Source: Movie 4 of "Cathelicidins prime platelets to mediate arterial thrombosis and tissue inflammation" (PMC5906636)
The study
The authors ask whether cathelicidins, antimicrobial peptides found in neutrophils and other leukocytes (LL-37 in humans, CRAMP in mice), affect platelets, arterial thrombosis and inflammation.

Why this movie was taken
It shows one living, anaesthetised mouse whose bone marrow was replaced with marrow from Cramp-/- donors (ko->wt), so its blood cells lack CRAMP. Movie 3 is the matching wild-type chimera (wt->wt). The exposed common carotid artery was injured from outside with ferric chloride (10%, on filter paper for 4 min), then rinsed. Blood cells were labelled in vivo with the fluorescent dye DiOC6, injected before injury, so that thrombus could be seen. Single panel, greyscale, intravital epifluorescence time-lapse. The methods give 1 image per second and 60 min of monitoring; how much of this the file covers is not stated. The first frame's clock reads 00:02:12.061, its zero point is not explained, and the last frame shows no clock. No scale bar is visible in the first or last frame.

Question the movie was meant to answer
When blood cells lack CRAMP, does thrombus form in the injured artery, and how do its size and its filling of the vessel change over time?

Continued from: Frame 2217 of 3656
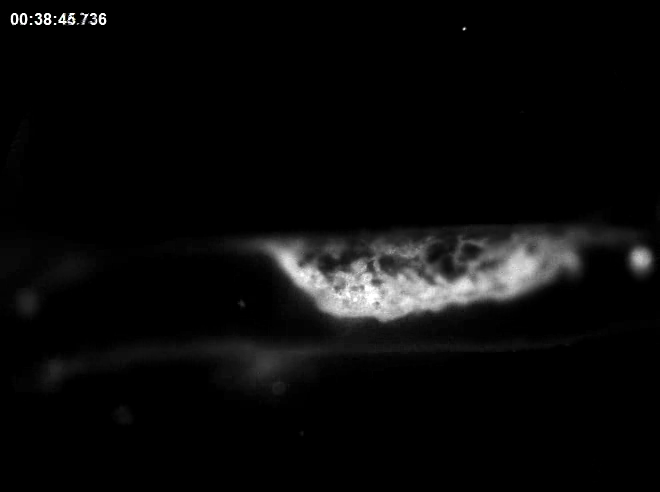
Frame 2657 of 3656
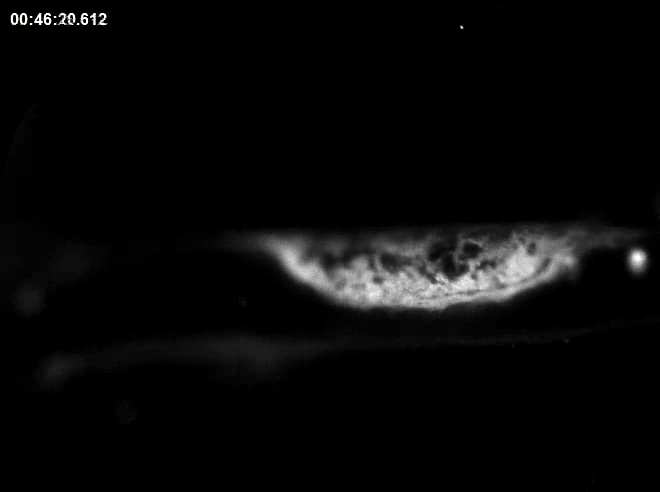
The thrombus is settling into a compact mound on one wall, with much slower turnover than before and no renewed spread across the artery. A small tuft of probably loosely bound platelets projects from the core at about 40.0 min but is largely gone by 40.5-41 min. The core's protruding corner then recedes, leaving a shallow, convex face by 46.3 min. Flow probably trims weakly bonded platelets there, although contraction could also draw the core back.

Toward the branched-clump end, a thin dark seam is visible by 40.0 min, as focus there improves, and marks off a band along the exposed face. Relative to the mesh holes it lies where a dark line was visible before the blur of 37-39 min, so it has come back into view rather than newly formed. It may separate a platelet layer added later from the older mesh, or mark a flap pressed flat against the clot.

The large mesh holes keep their places, so the base remains anchored. Overall dimming, including a step at about 43.4 min when the field shifts, and late softening of the core's pits are not evidence of platelet loss or packing. The lane stays open in projection, though flow is unseen.

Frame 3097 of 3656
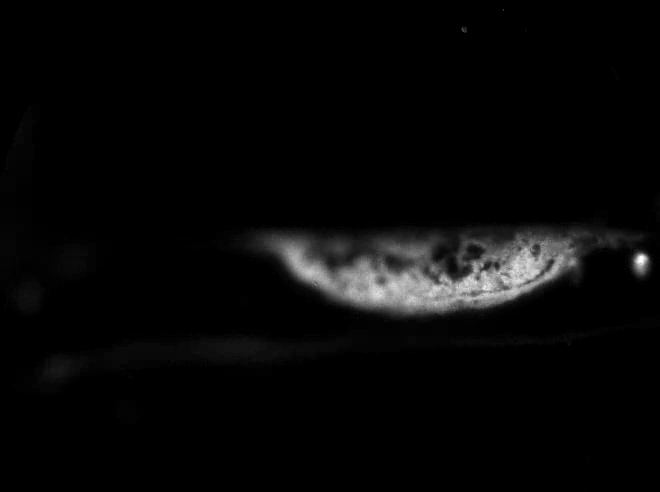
The thrombus has reached a near balance between platelet capture and loss, holding a compact mound on one wall for about 7.7 min without CRAMP in the blood cells. Turnover is confined to its exposed face: at about 48.9 min the core bulges modestly into the lane, with a notch beside it. The bulge then flattens, and by 51.5 min a small bump sits nearer the branched-clump end. By about 54 min the face is a smooth arc again. Flow probably removes or presses flat newly attached, weakly activated platelets before they consolidate.

The seam behind this face persists and looks more continuous while the outer contour changes, favouring a durable band bonded to the clot over a loose flap. The mesh holes also endure, so the base remains stable, probably supported by fibrin.

The late fuller outline is mostly vessel shift and softer focus at the lobe end, with little net growth. Dark lane still separates the mound from the opposite wall, so nothing suggests re-occlusion, though flow is unseen.

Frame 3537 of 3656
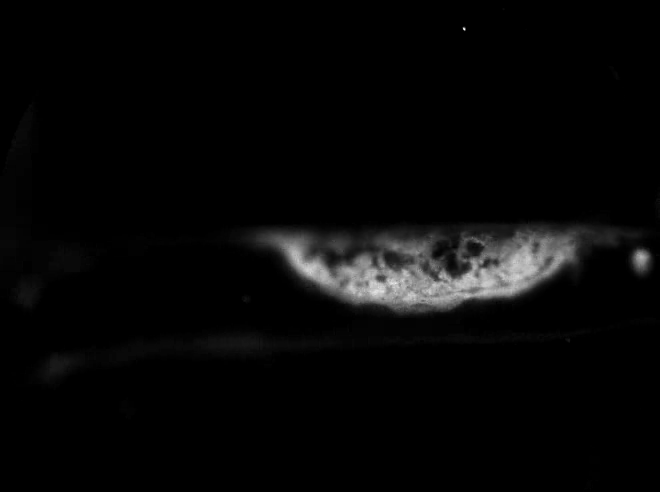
The thrombus remains a compact mound on one wall, with platelets apparently being gained and lost only along its exposed face and no net regrowth without CRAMP in the blood cells. At about 56.6 min a low bump sits on the core. The face is smoother by about 58 min, but at 60.5 min a stepped bulge stands there again, and by about 61.7 min it is a shallow cap flanked by notches. The cap reaches little farther into the lane than the earlier smooth face, while the flanks recede slightly, so some of the bump is probably left by trimming around it. Flow may be stripping weakly bonded surface platelets between a few new attachments.

The large mesh holes keep their places, consistent with a fibrin-supported base. Focus moves between the two ends, so the lobe's newly sharp pits and the fainter seam are not evidence of opening or sealing. Dark lane persists along the opposite wall, giving no sign of re-occlusion, although flow is unseen.

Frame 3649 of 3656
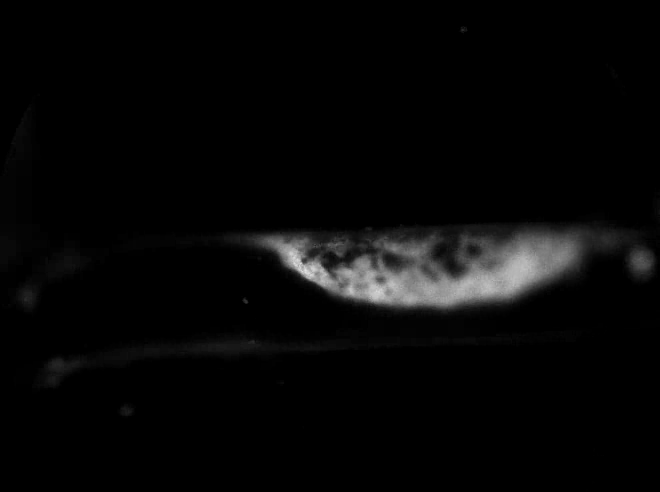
The thrombus trims its exposed face once more, so the mound stays about the same size, still covering roughly 60-70% of the artery's projected width at the core. The shallow cap on the core shrinks between about 61.7 and 62.7 min and is nearly level with the flanks by 63.3 min, leaving only small bumps. This happens at similar focus, so it is real. Flow is probably stripping or pressing flat a weakly bonded platelet layer, though no departing fragment is seen.

The seam and the large mesh holes persist until 63.3 min, showing that deeper platelets remain bound in place. The final blurring toward the branched-clump end and sharper pits in the lobe come from a focus shift, not packing or opening.

Dark lumen still separates the mound from the opposite wall. Platelets here could start and nearly span the artery, but did not keep that filling. The matching wild-type thrombus also opened, and ended as a similar but somewhat larger mound on one wall, so instability itself does not distinguish the two animals. The clearer differences in this pair are slower early filling and weaker refilling here; whether missing CRAMP causes them needs more animals.

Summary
Ferric chloride injury normally exposes adhesive, procoagulant wall material. Platelets anchor there and recruit neighbours, probably through ADP, thromboxane and thrombin, while flow and contraction reshape the clot. Here the blood cells lacked CRAMP. From a faint patch present when recording starts, separate clumps grew and merged, and by about 12.7 min the aggregate nearly spanned the artery in projection. Its front then stalled while gaps filled, until about 19 min. From 19 to 31 min it opened along one wall, and a dark lane passed the whole mass by about 31 min. During this opening, and again at 33-36 min, loose material on the exposed side brightened and faded within about 7 s, brighter when the opposite wall lay closer to the clot; vessel pulsation, breathing or changing flow acting on existing deposits explains this better than repeated loss and regrowth. A strand and patches in the lane at about 33-36 min did not last. From about 40 min a compact mound remained on the other wall, trading small bumps along its exposed face until the end, near 63.8 min. Platelet detachment best explains most of the shrinkage, but contraction may contribute, and neither flow nor departing fragments were seen.

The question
Partly answered. Thrombus does form without CRAMP in blood cells: it is sparse at frame 129 and large, nearly spanning the artery, by frame 729. That filling is not kept. The exposed side has opened by frame 1617, remains mostly open at frame 2041 despite flickering deposits, and by frame 3649 a smooth mound covers roughly 60-70% of the projected width at its core beside a dark lane. Stable occlusion is therefore unlikely, but single-plane fluorescence shows neither depth nor flow, so brief earlier occlusion cannot be excluded. Focus shifts, saturation and abrupt changes of field and brightness at about 12.8, 36.4 and 43.4 min prevent measuring volume.

The matching wild-type chimera (Movie 3) filled most of the imaged width by about 8 min of recording, over a longer stretch, against about 11-12 min here. It too opened, by about 29 min, but refilled much of the artery at about 34-42 and 48-55 min before ending as a somewhat larger mound. In this pair, missing CRAMP thus goes with slower early filling and weaker refilling, while opening is common to both. One animal each, with unknown delay before recording and unverified exposure, cannot show cause.

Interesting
1. Large holes in the mesh along the anchored wall keep their places from about 9 min to the end. They could be red-cell pockets, fibrin-rich zones or plasma channels. Persistence: fairly sure; contents: unknown. Test with labelled red cells, anti-fibrin antibody and perfused dextran in depth-resolved imaging.

2. The exposed face loses and sometimes regains material over minutes while the base stays, and loose material on it also moves with the vessel over seconds. This resembles the core-and-shell organisation described in other injury models, with a P-selectin-positive core, driven by thrombin, under an ADP-dependent shell (PMC13004377). The wild-type thrombus behaves similarly. Minute-scale turnover and the coupling to vessel movement: fairly sure; activation difference: a guess. Test with P-selectin and fibrin labelling, P2Y12 or thrombin inhibition, and fast imaging with simultaneous flow and pulse recording, in both chimeras.

3. A dark seam lies behind the exposed face, clear at about 22, 27 and 30-36 min and from 40 min to past 63 min, blurring when focus leaves that end. It sits close to the lengthwise cleft seen from about 9.5 min, so it probably marks the boundary between the early mesh and platelets added later; a flap pressed flat is an alternative. Persistence: fairly sure; origin in the cleft: moderate confidence. Test with two platelet labels injected at different times, then sectioning.

